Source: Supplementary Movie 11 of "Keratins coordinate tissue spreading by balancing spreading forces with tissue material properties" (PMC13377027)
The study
The authors reduce keratin in zebrafish embryos and test how the enveloping cell layer (EVL), the thin epithelium covering the embryo surface, deforms and responds to forces during epiboly.

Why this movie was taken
It belongs to an EVL wounding assay. A UV laser line destroys about 3-5 neighbouring EVL cells in gastrula-stage embryos (6-7 hpf). Left panel: embryo injected with 2 ng control morpholino ("Control MO"). Right panel: embryo injected with keratin 4 plus keratin 8 morpholinos, 1 ng each ("Keratin MO"), at the one-cell stage. The single channel, shown in orange-yellow, is most likely the actin reporter Utrophin-mCherry, as in the matching figure. Spinning-disk confocal. The printed clock runs 00:00 to 18:00, taken as min:s, so about 20 s per frame over 55 frames. It is not stated whether 00:00 is before or after ablation in each panel. Scale bar length is not given in the text available.

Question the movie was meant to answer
How do the wound and the surrounding cells behave over time after ablation in each condition, and do the two conditions differ?

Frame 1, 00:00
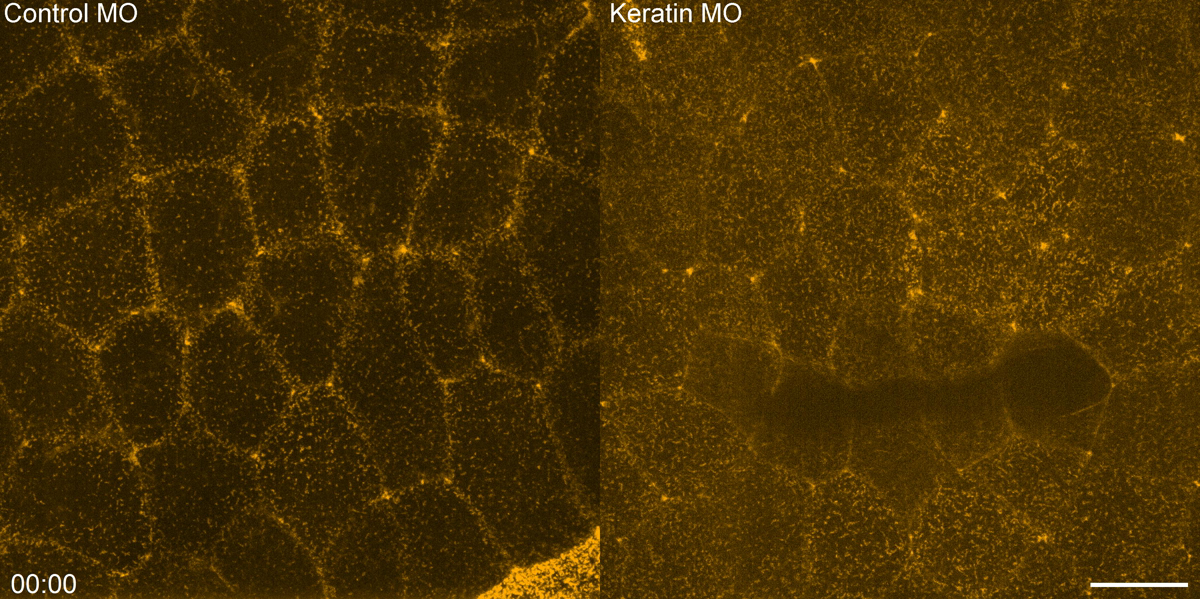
The enveloping layer (EVL) is a one-cell-thick epithelium that seals the embryo and is pulled toward the vegetal pole during epiboly. Its flat cells carry tension through junctional actomyosin, while keratin filaments, in epithelia generally, are anchored at desmosomes and help cells resist stretch. Cutting a few cells removes local support: neighbours should recoil if the sheet is under tension, then close the gap if they can assemble a contractile actin edge or move in. Comparing control with keratin 4/8 knockdown asks whether keratin alters either step.

The control EVL is still continuous, its polygonal cells joined along actin-rich borders with the strongest signal at many vertices. The short actin specks across their apical surfaces are probably protrusions of the kind that precede microridges. The dense actin beyond the last cell row is almost certainly yolk-cell cortex, because the keratin recording of this same embryo (Supplementary Movie 10) shows a keratin-free territory there. That recording also shows that a few intact EVL cells carry almost no labelled keratin.

The keratin-depleted EVL already appears ablated: several adjoining cells have lost their apical actin specks along a band, yet some of their borders remain, so destroyed cells may not yet have cleared. No bright actin edge surrounds them yet, so the cut is probably fresh. The panels are at different stages, and the fainter borders in the knockdown cannot be assigned to keratin loss, since labelling and focal plane may differ.

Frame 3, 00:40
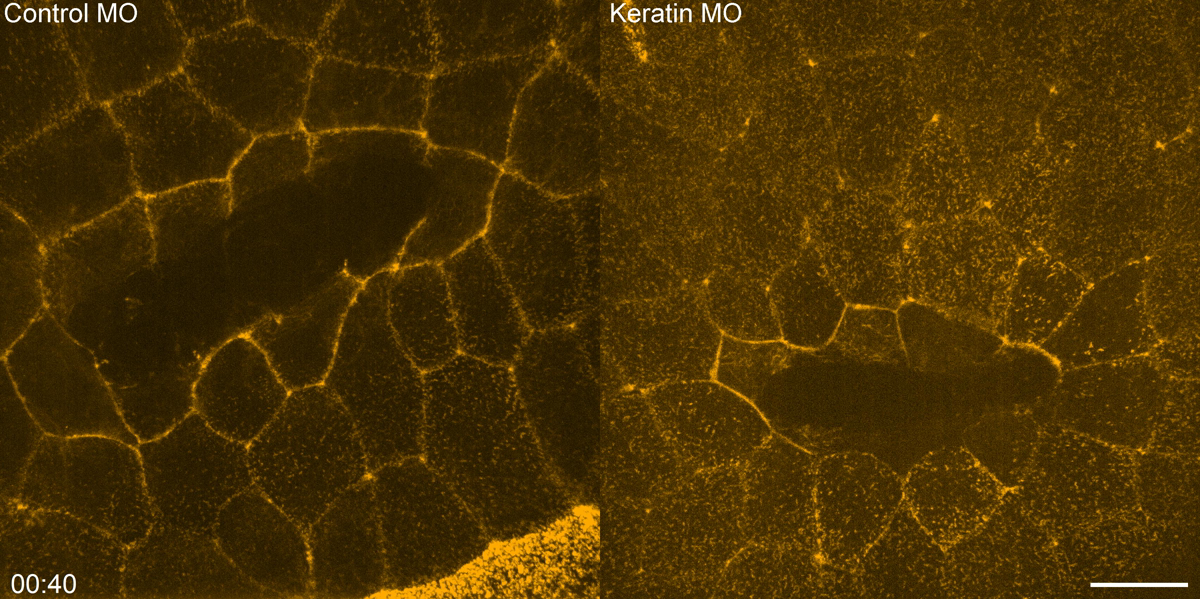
The control EVL is now wounded and passes from recoil to inward pull within 40 s. When the laser cuts through a row of cells, severing their shared borders into stubs, the flanking vertices on both sides first move outward by up to about a fifth of a cell width, as expected if the sheet was under tension. The far rim and both ends then reverse toward the gap, but the near-margin rim does not return; it slips slightly further toward the margin while the yolk cortex and the cells between come up to meet it. Neighbours turn speckled borders into continuous actin lines around the damaged cells and lose many apical specks. The keratin recording of this embryo shows that cut cells keep keratin-filled pieces on the wound side of those lines, so the lines are junctions with intact neighbours rather than the cut edge itself. Calcium- or Rho-triggered actomyosin contraction is a likely cause, although myosin is not labelled.

The keratin-depleted EVL also recruits actin to the wound border and draws in both wound ends from its first interval, so keratin reduction does not abolish this early response. Its actin edge is patchier, however, and has faded along part of the lower side. Its edge actin brightened about 20 s before the control's, so its recoil probably preceded recording and cannot be compared.

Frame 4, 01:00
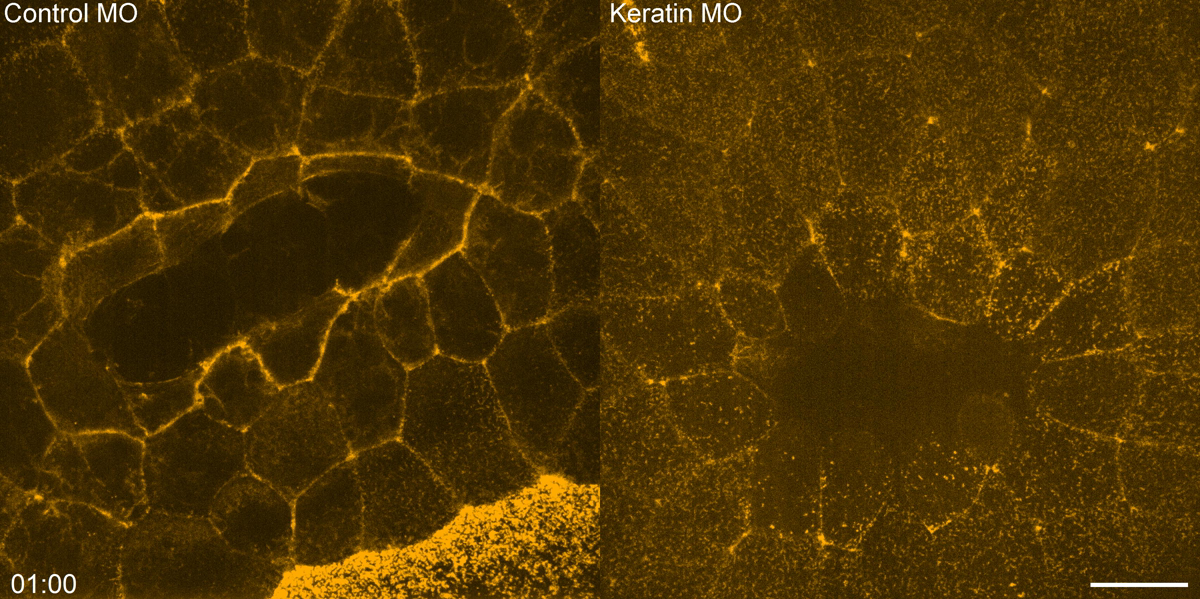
The control EVL contracts well beyond the wound, and the actin response spreads into rows that were not cut. Cells behind the rim lose more apical specks, their borders sharpen into thin lines, and several cells between wound and margin become smaller. The opposite rim and both ends move inward, while the near-margin rim shifts slightly toward the margin. The yolk cortex nonetheless approaches quickly, so shortening of the intervening cells probably pulls it in. A thick actin border persists, and the fainter second edge inside it is the torn edge of the cut cells, because in the keratin recording of this embryo the strip between the two lines is still filled with keratin network.

The keratin-depleted EVL hides most of its wound-edge actin within 20 s, yet it keeps contracting: the two ends of the wound draw together by about a seventh and neighbours' borders point toward the gap. An edge that had failed under load should have let the ends slip back, so the cable has more likely dipped out of focus, as the blurred, speck-free zone around the gap also suggests. Its speck loss stays more local than in the control.

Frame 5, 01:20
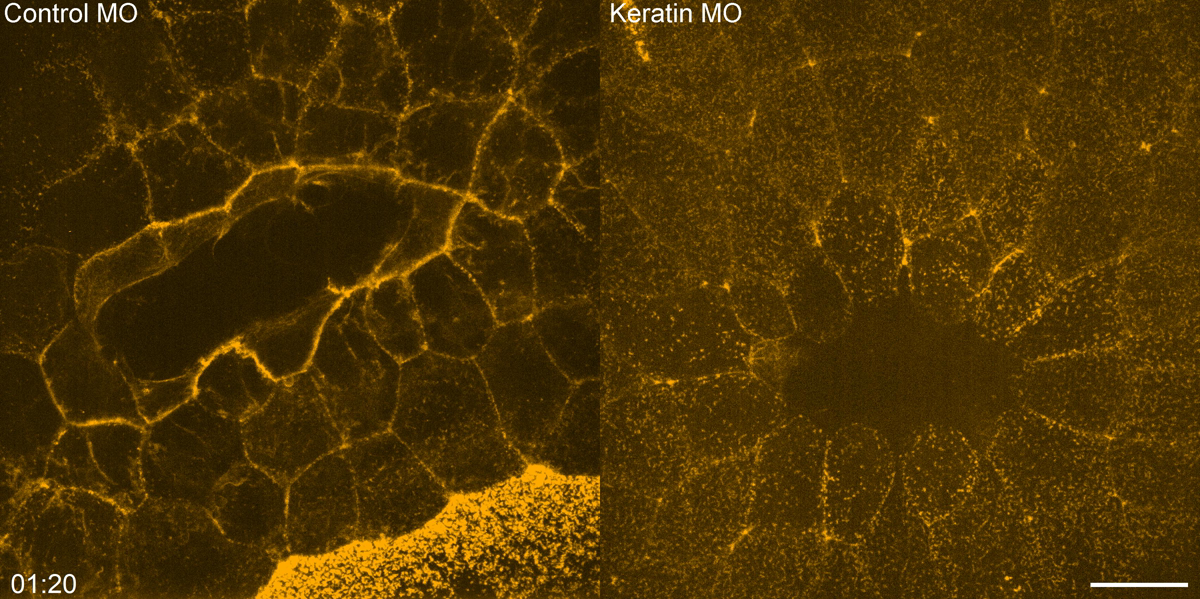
The control EVL keeps contracting toward the wound, with a continuous actin line along the junctions between cut and intact cells. The rim farther from the margin and both ends move inward again, while the near-margin rim still barely moves. The yolk cortex keeps approaching, but by a smaller step. Inside the thick line, the scalloped outline of the gap smooths out and a faint actin sheet lines parts of it. That sheet carries a dense keratin network in the recording of this embryo, so it is the surviving part of the cut cells, which shrinks and brightens, rather than neighbours spreading forward. Behind the rim, many borders turn beaded or ragged and cells gain short actin filaments, so actin is being rearranged well beyond the cut cells.

The keratin-depleted EVL is also closing. Neighbours bring rounded, speckled fronts up to a now clearly bounded, smaller gap, and their shared borders converge on it radially. A cable hidden below the focal plane could pull them in like this; contraction of the surrounding cells or crawling remain possible, since no edge actin can be seen.

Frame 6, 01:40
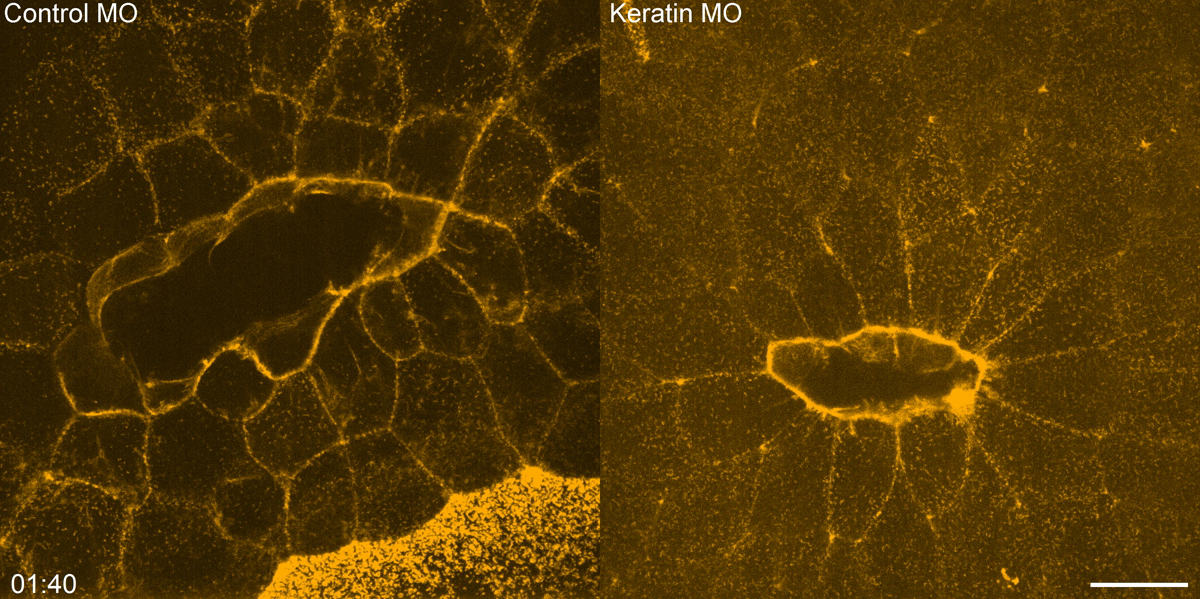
The keratin-depleted EVL now reveals a complete actin ring around a smaller wound. Its neighbours narrow into wedges, and their borders run straight into the ring, as expected if a contractile purse-string is gathering them inward. The fainter actin sheet just inside much of the ring still carries the stub of a severed border, so it is probably what remains of the cut cells, like the keratin-filled strip in the control. A dense actin clump at one end could be a damaged-cell remnant or locally concentrated cable. Such a thick ring probably did not assemble from nothing in 20 s; the wound kept shortening at an even pace while its edge was out of view, so a focus shift has brought an existing cable into view.

The control EVL keeps drawing in its far rim and both ends, but a little more slowly, and its near-margin rim still holds. The yolk cortex has stopped approaching, so the long-range contraction is probably easing. Fine apical specks also seem to be returning in cells away from the wound. Keratin reduction clearly permits ring formation, and the knockdown seems to run only some 20-40 s ahead of the control, though wound size and position still differ.

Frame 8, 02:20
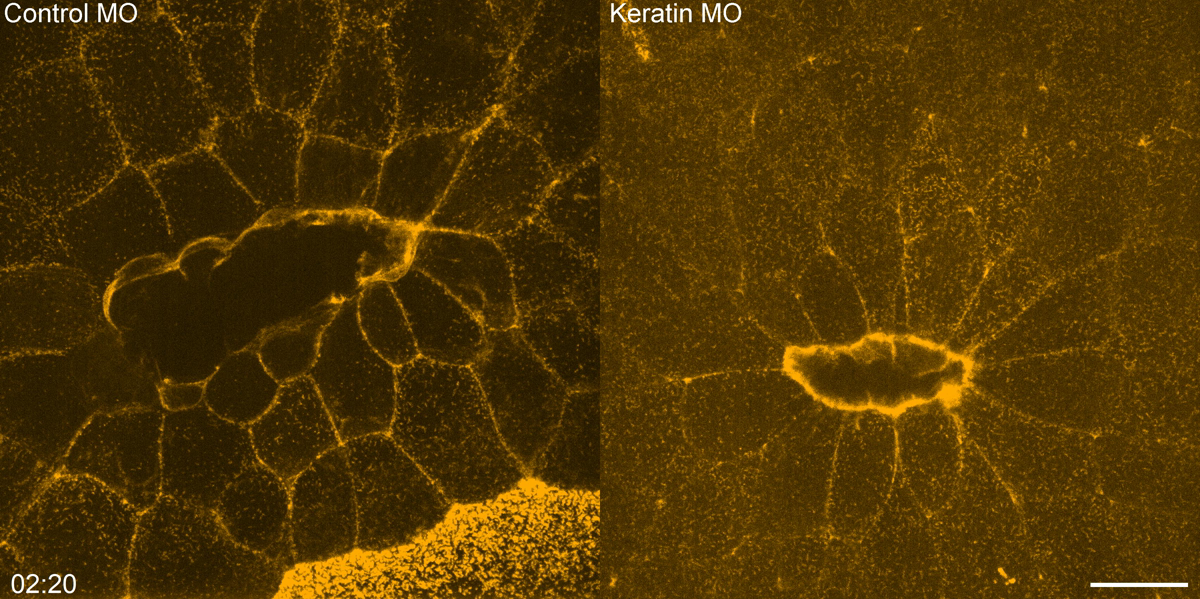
The control EVL now closes its wound unevenly: the cells away from the margin keep moving in while those near it begin to relax. The far rim and the ends advance steadily, and the rim cells there stretch toward the gap. In the keratin recording of this embryo, the scalloped actin along the far rim follows keratin-bright crescents, so the cut cells have shrunk to narrow pieces that ride inward with their intact neighbours. On the near-margin side, thick actin fades to thin, beaded borders and the edge becomes discontinuous, although loss of focus could explain part of the dimming. The yolk cortex edges back, and the cells between regain dense apical actin rods. Local contraction there is probably falling, so epibolic pull regains ground. A small rounded compartment now shows between those fading borders and the gap; it still holds a keratin network, so it is a largely intact cell at the wound edge, and the thick line behind it was its contracted junction.

The keratin-depleted EVL keeps tightening its ring. It shortens and narrows while its actin band thickens, and the faint inner sheet is largely lost into it, consistent with purse-string contraction that gathers up the remains of cut cells. Neighbours' borders remain aimed at the ring.

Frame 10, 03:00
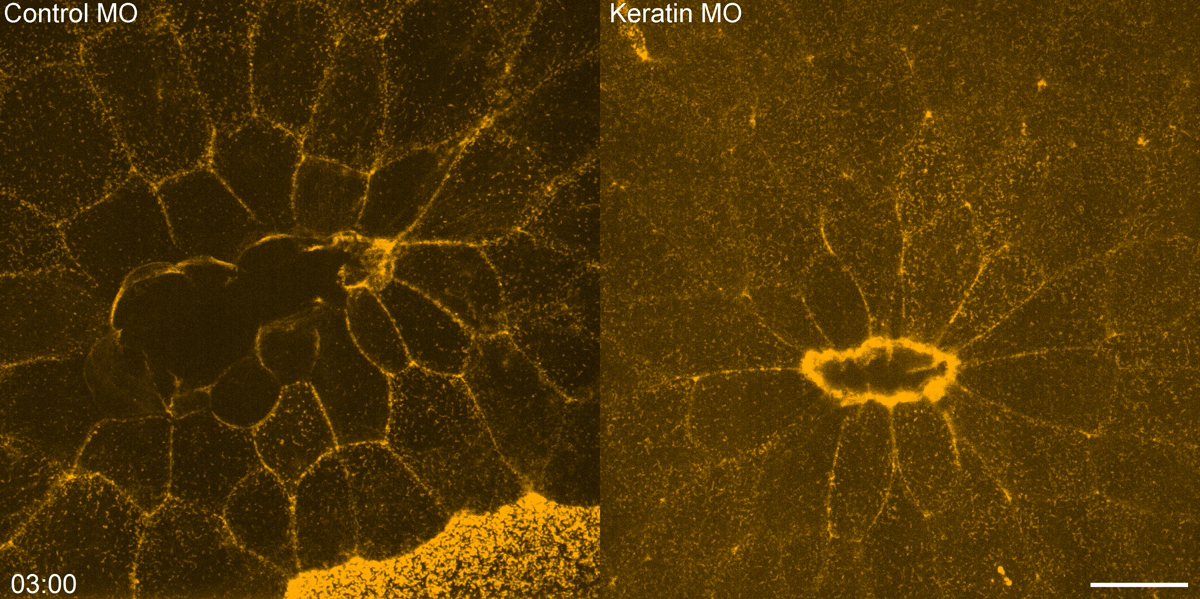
The control EVL still closes mainly from the side away from the margin. Cells on the far side move in by roughly the same step as before, and actin at one end gathers into a compact knot that advances with its attached borders. The keratin recording of this embryo shows a keratin-bright crescent in that knot, so it is probably the remnant of a cut cell being crumpled as the wound end contracts. Elsewhere the rim thins and breaks into rounded lobes, which are the shrunken keratin-rich pieces of other cut cells. At the near-margin side two compartments round up and bulge into the gap. One is full of keratin network and the other is a cell that had almost no labelled keratin before the cut; both are surviving cells, probably rounding because no taut edge holds them flat. The yolk cortex slips back a little more and apical actin rods persist, supporting relaxation on the margin side.

The keratin-depleted EVL keeps contracting its ring, shortening it by about a sixth in 40 s as the actin band thickens and its outline evens into an ellipse. Neighbours stay stretched toward it, so the purse-string is pulling on the cells around it.

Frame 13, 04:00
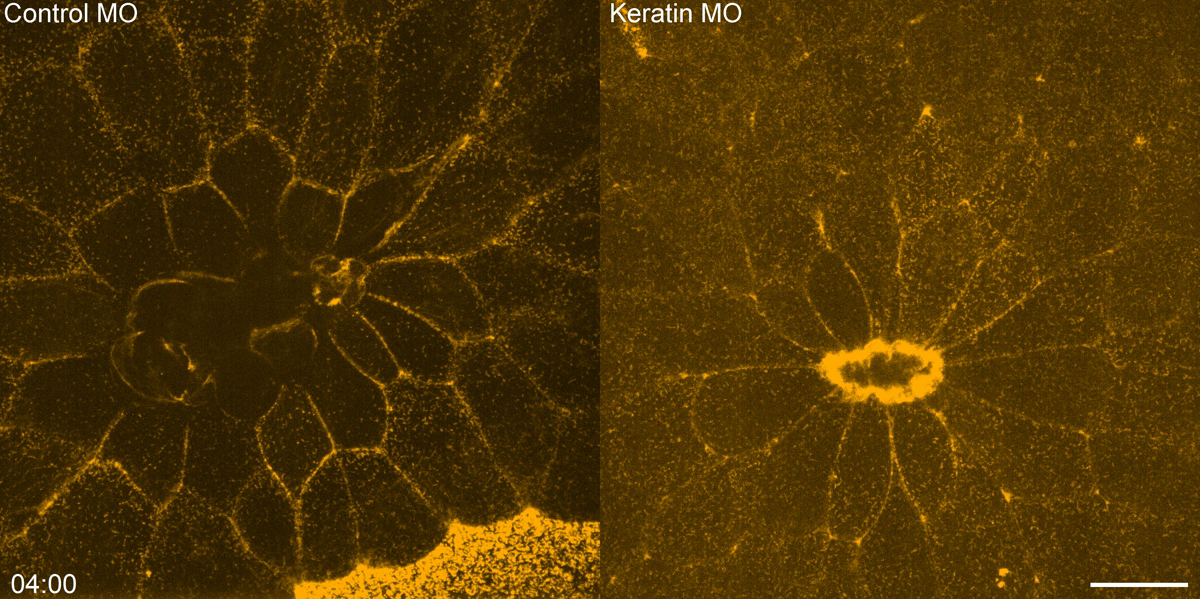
The keratin-depleted EVL keeps closing through its ring, whose long axis shortens by about a fifth in this minute while its width falls by only about a tenth. The actin band thickens into the opening, as expected when a purse-string packs a similar amount of cable into a shorter perimeter. Vertices one cell away barely move, so the neighbours at the ring's ends lengthen: they yield to the pull instead of being dragged in whole.

The control EVL still brings in its far-side cells, faster than its margin-side cells, which stay nearly in place as the yolk cortex slips back further. Its rim shows no continuous actin line now, and many borders fade before reaching the gap; the edge has probably dipped below the focal plane, so the cable need not be gone. The compact knot moves inward but loosens into rounded shells, and the lobe at the opposite end gains internal actin patches. Both are wrapped by keratin-bright crescents in the recording of this embryo, so they are probably remnants of cut cells rounding and curling above the hidden edge.

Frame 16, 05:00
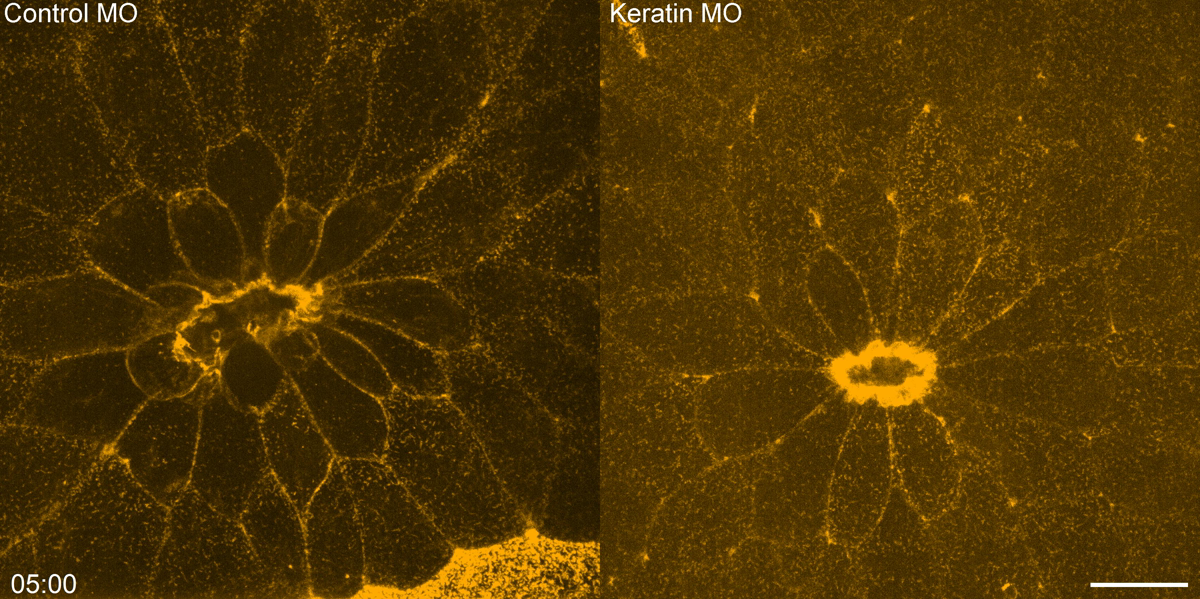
The control EVL does have a strong actin rim gathering its neighbours around a much narrower wound. Most of their borders now reach it, and many of the cells taper into wedges or teardrops. So much actin appearing within 20 s, while the surrounding cells barely shift, must mostly be a change of focus to a deeper plane, so the broken-up rim I described at 03:00 and 04:00 was largely an out-of-focus one. The wound edge probably sits below bulging cell tops and the curled remains of cut cells, whose keratin shells overlie both ends of the rim in the recording of this embryo. The rim is irregular, with actin clumped at both ends. The smooth compartment lacking apical specks on its margin side is an intact neighbour that carried almost no labelled keratin before the cut, now squeezed into a wedge. The yolk cortex keeps slipping back, so margin-side tissue lengthens while the rim holds.

The keratin-depleted EVL tightens more slowly: its ring shortens by about a tenth, its width holds, and its thickening actin band narrows the opening. Its smoother ring cannot yet be credited to keratin loss.

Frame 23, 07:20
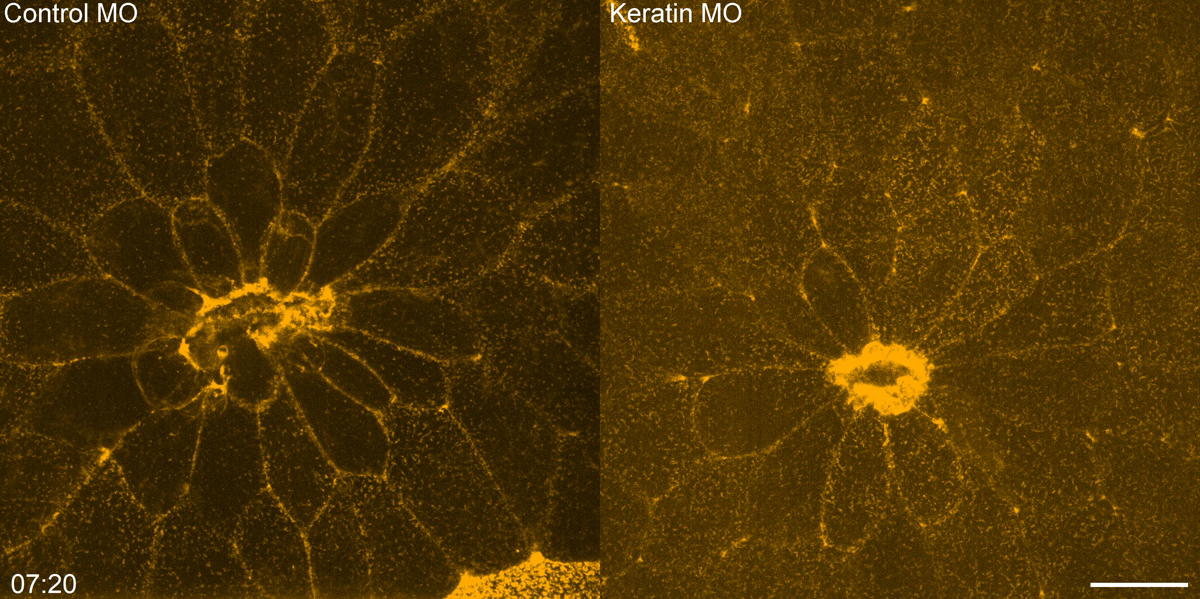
Both wounds have passed from rapid shortening to slow consolidation, probably because the stretched neighbours now pull back about as hard as the rims contract.

The control EVL narrows its gap mainly at the end opposite the smooth compartment, where clumped actin spreads into a ragged mesh that nearly bridges it. The rim's overall length hardly changes, so crowded cell fronts or contracting debris are likelier there than a shortening cable. In the keratin recording of this embryo, keratin-bearing cell bodies still stop at the rim, so the mesh lies within the remaining gap. The smooth compartment persists as a keratin-poor neighbour wedged into the rim. The yolk cortex keeps retreating steadily; nearby vertices follow by less and the rim scarcely moves. This graded stretch lengthens margin-side cells and suggests that the rim anchors them against epibolic pull.

The keratin-depleted EVL hardly changes its ring's outer outline, which becomes slightly rounder as actin thickens inward and shrinks the opening by about a third. Neighbours remain drawn out toward it, so their attachments still carry load despite keratin reduction. Similar slowing in both panels gives no clear keratin-specific defect.

